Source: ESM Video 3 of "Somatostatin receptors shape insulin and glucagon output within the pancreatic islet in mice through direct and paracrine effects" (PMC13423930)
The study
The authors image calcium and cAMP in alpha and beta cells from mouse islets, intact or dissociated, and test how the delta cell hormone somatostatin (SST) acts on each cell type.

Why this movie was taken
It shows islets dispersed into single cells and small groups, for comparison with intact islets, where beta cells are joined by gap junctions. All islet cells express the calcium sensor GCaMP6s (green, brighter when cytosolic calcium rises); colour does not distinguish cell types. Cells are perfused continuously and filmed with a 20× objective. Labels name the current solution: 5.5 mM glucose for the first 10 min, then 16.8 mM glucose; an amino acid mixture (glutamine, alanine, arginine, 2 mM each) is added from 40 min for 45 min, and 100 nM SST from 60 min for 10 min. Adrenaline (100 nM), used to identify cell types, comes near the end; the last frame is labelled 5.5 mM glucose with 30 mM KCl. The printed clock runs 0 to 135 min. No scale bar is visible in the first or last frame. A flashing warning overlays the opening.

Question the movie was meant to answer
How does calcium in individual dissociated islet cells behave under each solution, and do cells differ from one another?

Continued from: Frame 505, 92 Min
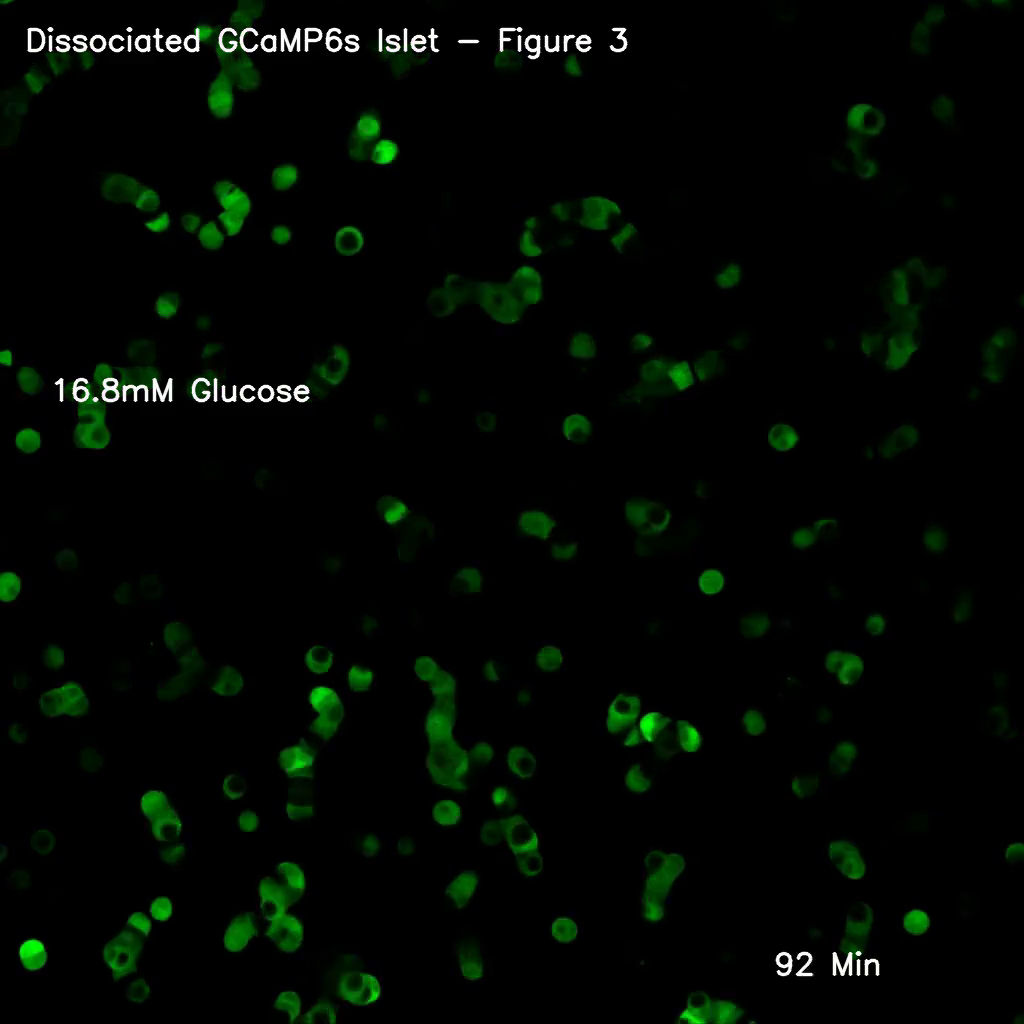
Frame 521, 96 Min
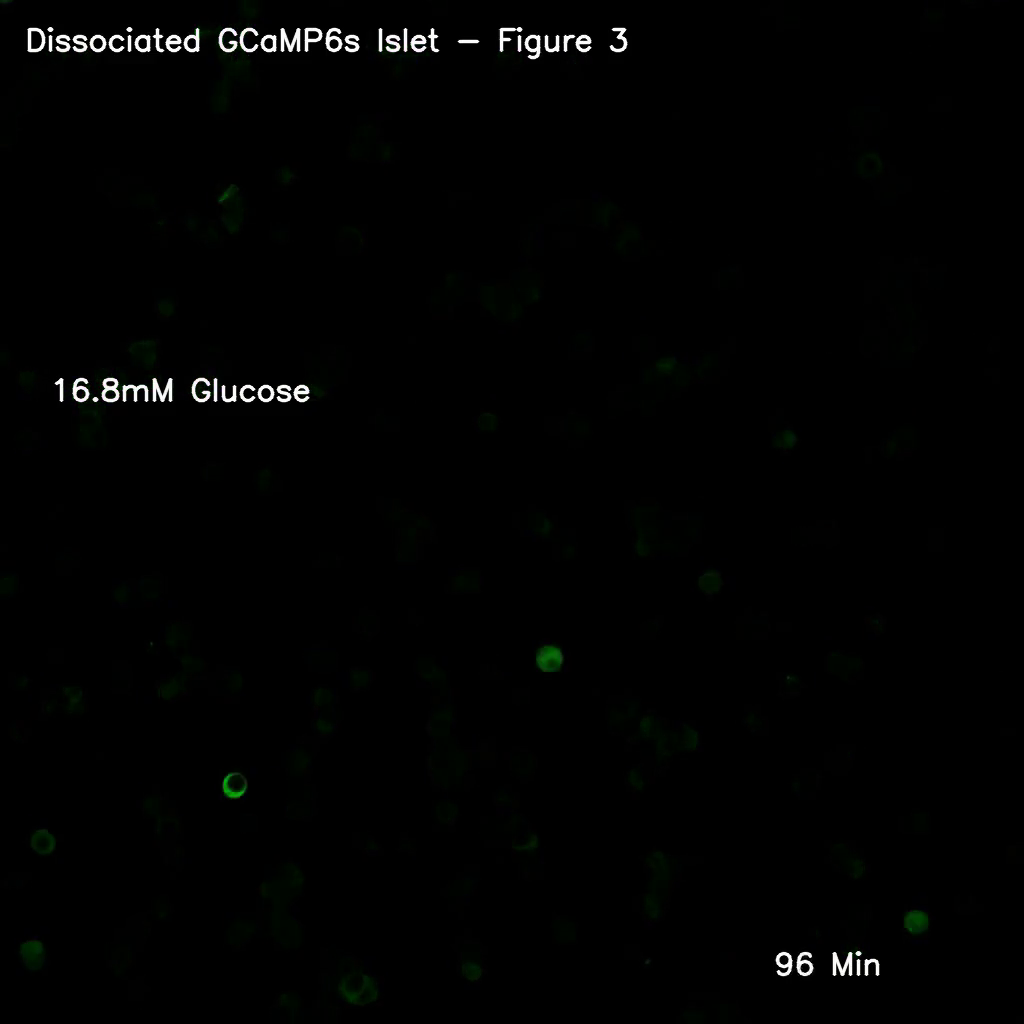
Nearly all the cells, probably mostly beta cells, now shut off calcium entry although the label still reads 16.8 mM glucose. Most of the fall comes between 92 and 93 min, and nearly all stragglers are low by 94 to 95. Separate cells and groups fall together, so a shared hyperpolarising influence is likelier than coincident troughs. Faint outlines remain, so the cells are still there. The long column goes dark too, so my idea that glucose alone sustained it was probably wrong.

Lost amino acid drive could leave the membrane hyperpolarised, with sodium pumping adding to it. Alternatively, adrenaline may have arrived ahead of its label, as solutions seemed to earlier; through alpha-2 receptors and Gi it inhibits beta cells.

Two single cells do the reverse: one dims, then rises from 95 min, and a ring-shaped cell rises at 96. This argues against lost illumination. They could be alpha cells excited by adrenaline, or independently firing beta cells; only the label or further responses can tell.

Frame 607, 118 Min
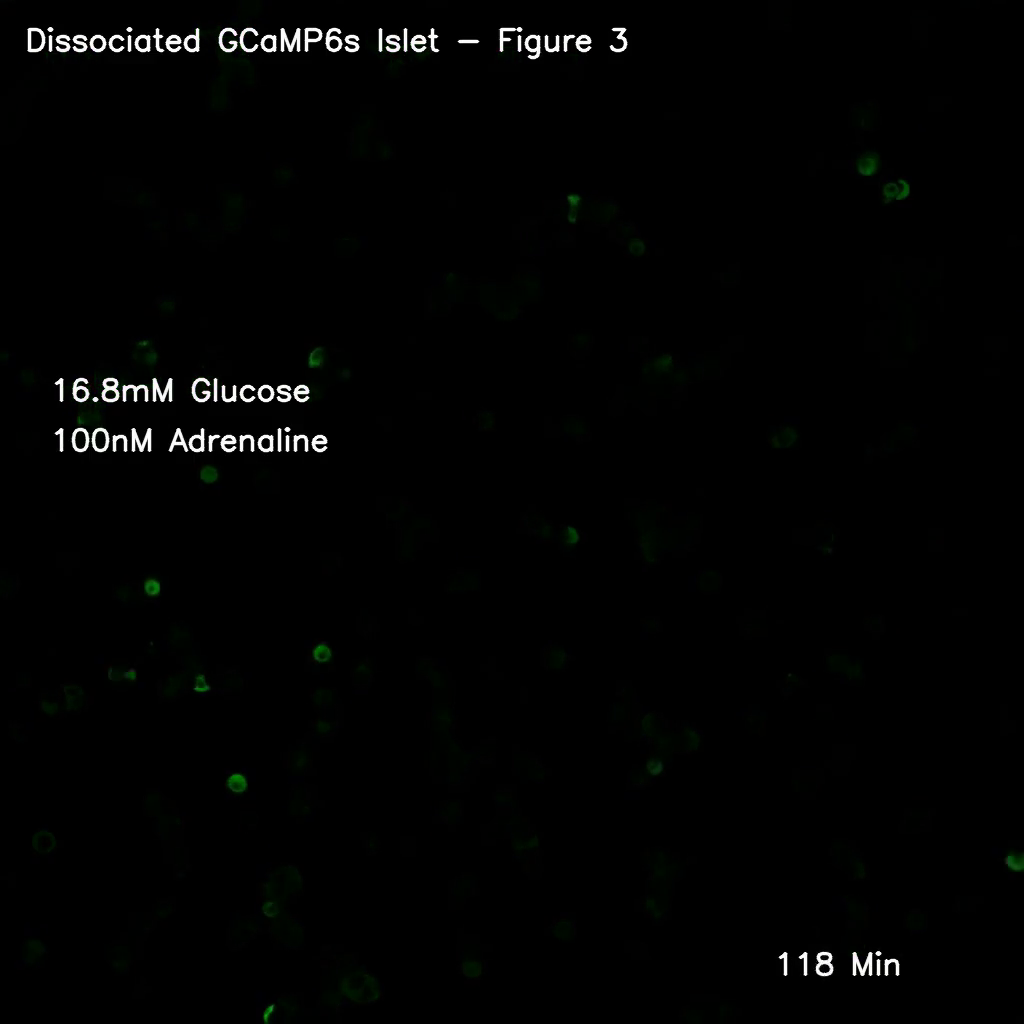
The beta cells first regain their glucose-driven oscillations, then adrenaline probably shuts most of them down. Calcium returns from about 98 min and the population peaks near 100 and again near 108 min, with 7 to 8 min between a group's bursts. Groups keep different delays: the long column fires at 99 to 101 and 107 to 109, the large distant cluster only at 101 to 103 and 111, and the beaded chain's upper and lower cells at different times again. So glucose alone does drive the column, and the 96 min silence was a transient undershoot after amino acid washout, not early adrenaline; a common restart may explain why the first bursts lie close together.

Most activity then collapses between 111 and 113 min as the adrenaline label appears. Alpha-2 receptors acting through Gi probably repolarise these cells. At the same moment about ten scattered, mostly small cells that had been almost dark raise calcium abruptly, and most stay raised or flicker to 118. These are probably alpha cells; adrenaline raises alpha cell calcium and is used to identify them [PMC11033163]. Most of them had been silent at 5.5 mM glucose, surged with amino acids and gone quiet under SST, which would fit direct inhibition of alpha cells.

The ring-shaped cell is also raised, but it fired in nearly every solution, so its identity is open. The other late riser at 96 min is dark, as are the crescent and edge cells active at 5.5 mM, making them unlikely alpha cells.

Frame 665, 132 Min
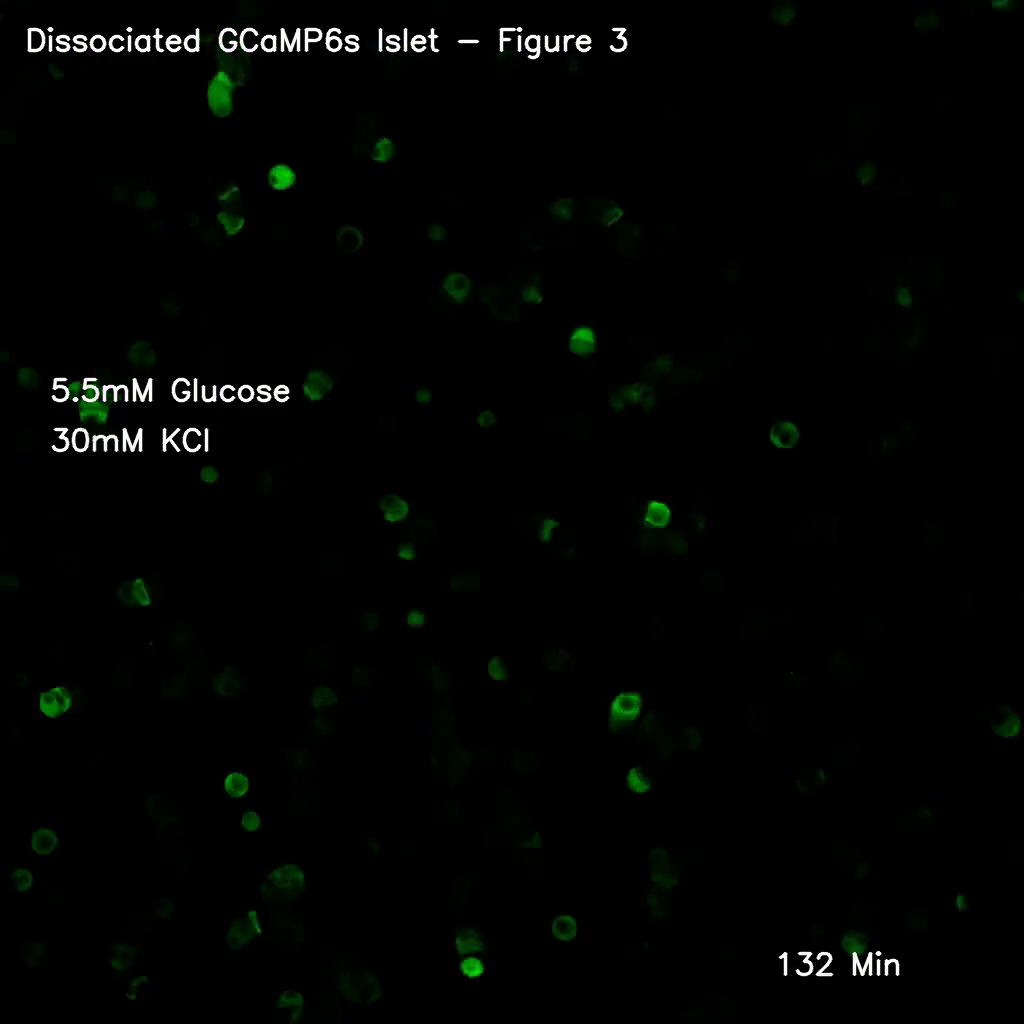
The beta cells probably escape adrenaline and fire one more asynchronous burst before low glucose can silence them. Adrenaline remains labelled at 120 min, when they are almost uniformly low, and the label changes to 5.5 mM glucose at 122 min. Dozens of separate cells and groups then raise cytosolic calcium by 125 to 127 min. Lower glucose cannot explain a rise. More likely, Gi signalling fades while residual glucose and ATP still keep many K-ATP channels closed; adrenaline inhibition of beta cells is known to reverse on washout [PMC9640998].

The activity is brief and unsynchronised, with onsets spread over some four minutes. A lower group is strong at 125 min, dim at 127 and dark by 130, while other cells first fire later. Fewer are active by 130, fitting K-ATP channels reopening. At 132 min, KCl is labelled but many cells remain dark, so its direct depolarisation has probably not fully reached them.

Most of the small cells that adrenaline had switched on fall dark within about a minute of its removal, before the beta cell burst builds. Cells gained and lost with the drug strengthen their calling as alpha cells. Two other small single cells stay raised; that does not decide their identity, since alpha cells can also be active at 5.5 mM glucose.

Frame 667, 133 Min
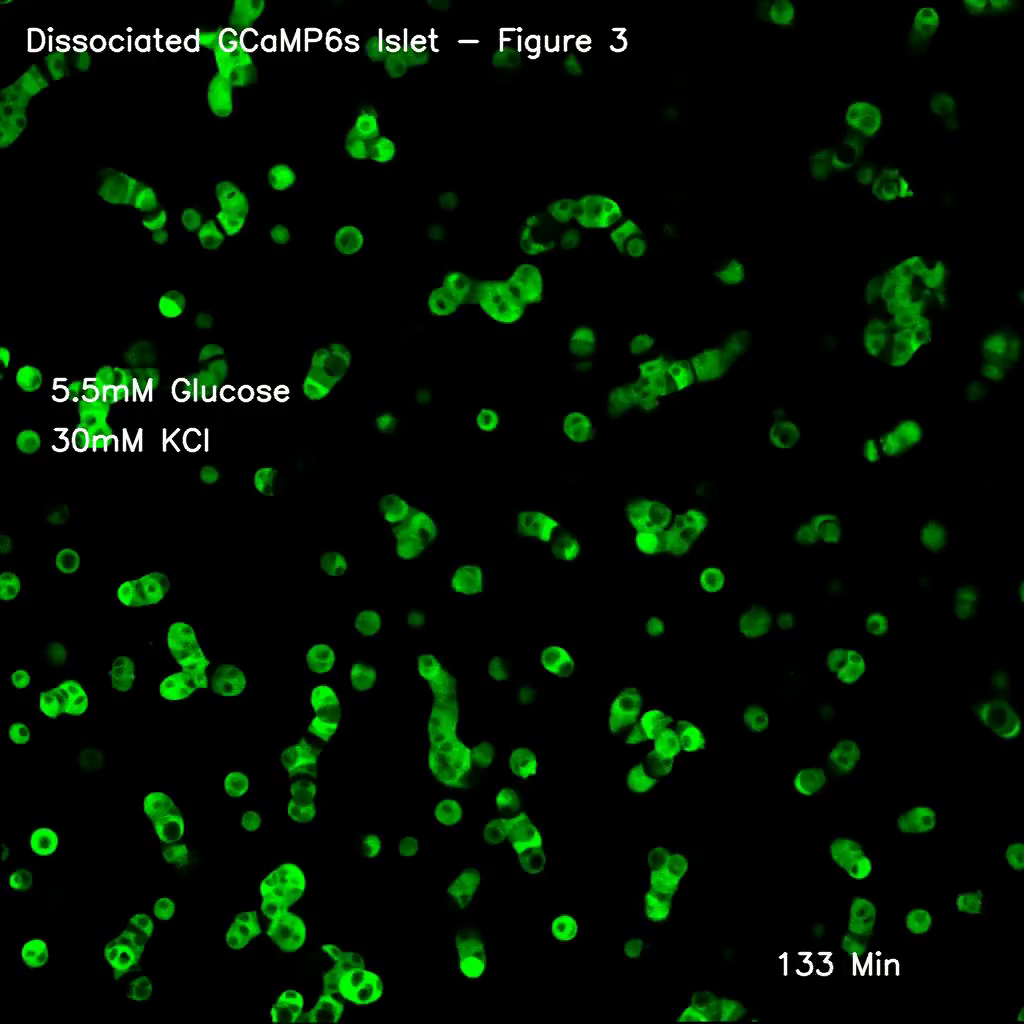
The islet cells now open their voltage-gated calcium channels almost together, as 30 mM KCl depolarises them directly. Raising outside potassium shifts its equilibrium potential to roughly −40 mV, so even open K-ATP channels can no longer hold the membrane negative, and low glucose or fading Gi signalling hardly matters. Within about 30 seconds, single cells, the long column, the beaded chain and the large distant cluster go from dark or faint to strong. Isolated cells join in, so gap junctions are not needed. This supports my view that KCl had not fully arrived at 132 min.

The silent cells therefore kept working calcium entry and sensor, making death or bleaching unlikely as the main cause of their earlier silence. Several small, already raised cells gain little or dim slightly, arguing against a gain change. Weaker cells remain inside bright groups, perhaps from less sensor, fewer calcium channels or damage. Because KCl excites alpha, beta and delta cells alike, it cannot identify cell type.

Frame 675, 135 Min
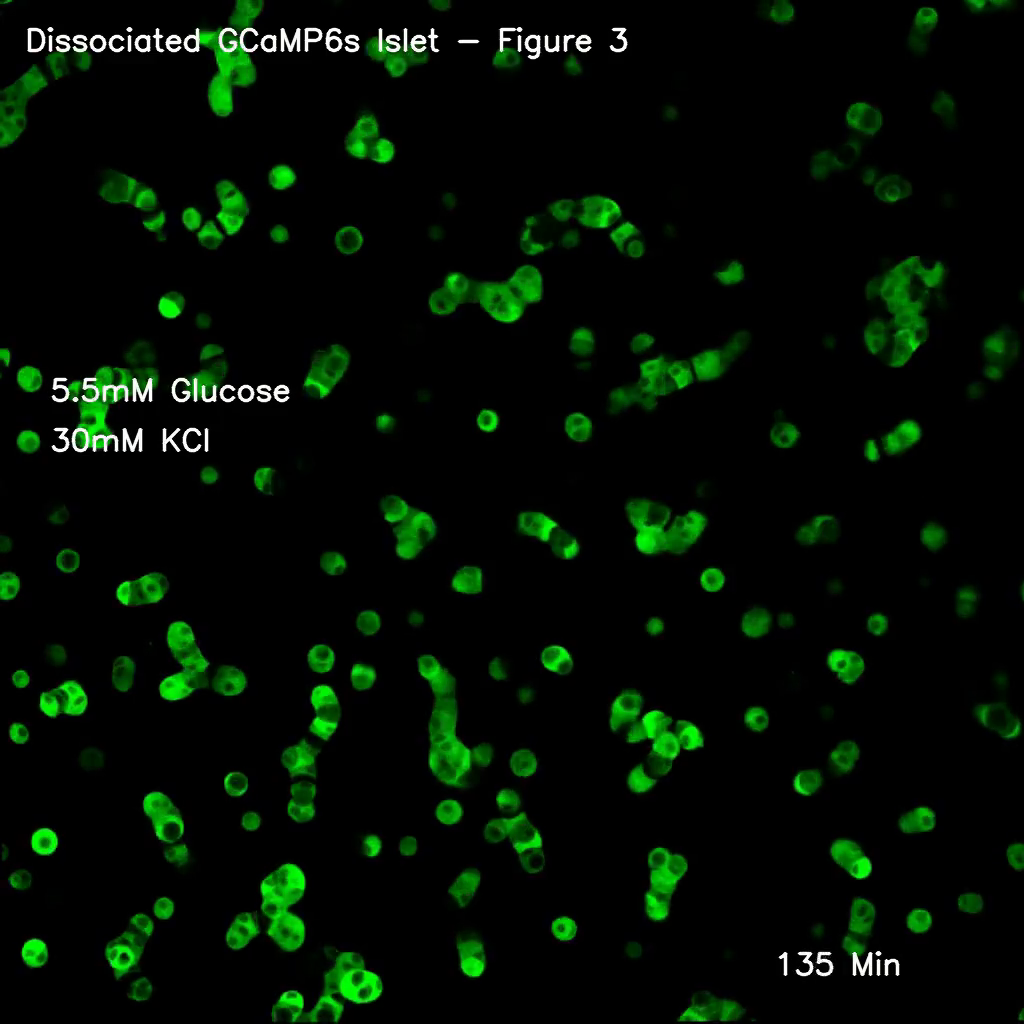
The depolarised islet cells hold their calcium channels partly open, so the KCl response becomes a sustained plateau instead of another oscillation. Nearly every group is still raised at 135 min, including the long column, beaded chain and large distant cluster. Clamped near the potassium equilibrium potential, the membrane probably cannot repolarise to end a burst.

The plateau sags unevenly: several single cells and the top cell of one trio dim while neighbours hold. Channel inactivation and calcium pumping would explain this. A few single cells become more ring-like, perhaps because entry continues at the membrane while the interior clears, though a slight focus change could look similar. A few angular cells lose bright projections and round up, possibly through KCl-driven swelling or calcium-activated contraction.

Dark segments persist within the beaded chain, so those cells probably carry little sensor or lack working calcium entry, making silence there uninformative about glucose or SST.

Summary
Dispersed islet cells turn membrane voltage into cytosolic calcium, which GCaMP6s reports. At 5.5 mM glucose most stay at rest while a few fire alone. From about 14 min, high glucose recruits most cells, probably beta cells, within two minutes as metabolism closes K-ATP channels and calcium channels open. By 21 min many decline, and by 41 min cells and groups cycle about every five to six minutes out of step. Amino acids (about 42 min) recruit nearly all cells and replace most cycling with a declining plateau. SST lowers calcium below half in about two thirds of cells and groups by 64–66 min; many partly recover before its label goes, and the population overshoots at 75 min after removal. Amino acid washout brings near-silence at 93–96 min, then oscillations return by 100 min. Adrenaline silences most cells at 112 min, probably through Gi signalling, while about ten small, previously dark cells switch on until it is removed. After a brief burst at 124–130 min, KCl directly depolarises nearly all cells by 133 min.

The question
The movie answers much of it. Calcium is mostly low at 5.5 mM glucose (0–11 min), rises with staggered onsets in high glucose (14–18), oscillates asynchronously (25–41), is sustained with amino acids (42–61), falls unevenly with SST (62–66) and mostly shuts off with adrenaline (112–122). Cells clearly differ in threshold, timing and inhibition, and the KCl response (133–135) shows that most silent cells could still respond. Adrenaline separates a small set of probable alpha cells: mostly silent at 5.5 mM glucose, little affected by high glucose in about half, strongly raised by amino acids, quiet during SST, and on only while adrenaline is present later. Identity still rests on that response alone, without staining. SST also acts on isolated cells, so coupling is not needed. In the paper's intact islet movie the average signal falls only by about a fifth under SST, but one islet and one dish cannot establish that difference.

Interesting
Calcium nearly vanishes at 93–96 min after amino acid washout, although glucose remains high and oscillations later return. The intact islet does the same, so dispersal is not the cause. Sodium loaded with alanine may leave the electrogenic pump running, hyperpolarising cells; altered metabolism is another possibility. The transient is clear; its cause is uncertain. Removing each amino acid separately, with voltage and sodium recording and ouabain, would test this.

Many cells fire at 124–130 min, after the label changes from adrenaline to 5.5 mM glucose, and the intact islet shows a similar burst. Gi signalling may fade faster than ATP falls. I am sure of the burst, less of the mechanism. Removing adrenaline at constant glucose, and lowering glucose without adrenaline, while imaging cAMP and ATP/ADP, would separate these.

The probable alpha cells fall quiet under SST while amino acids persist. Some were already fading, so part of this may be a waning amino acid response, but several revive as SST leaves (73–76 min), favouring direct inhibition. SST receptor blockers on identified alpha cells, and the same timing without SST, would test it.

Touching cells sometimes rise together, yet partners often diverge or fire in sequence (39–41, 61, 83 min). Dissociation may leave uneven gap junctions, or types may differ. Divergence is clear; its cause is not. Dye transfer, paired recording, connexin-36 loss and staining afterwards for insulin, glucagon and somatostatin would test this.

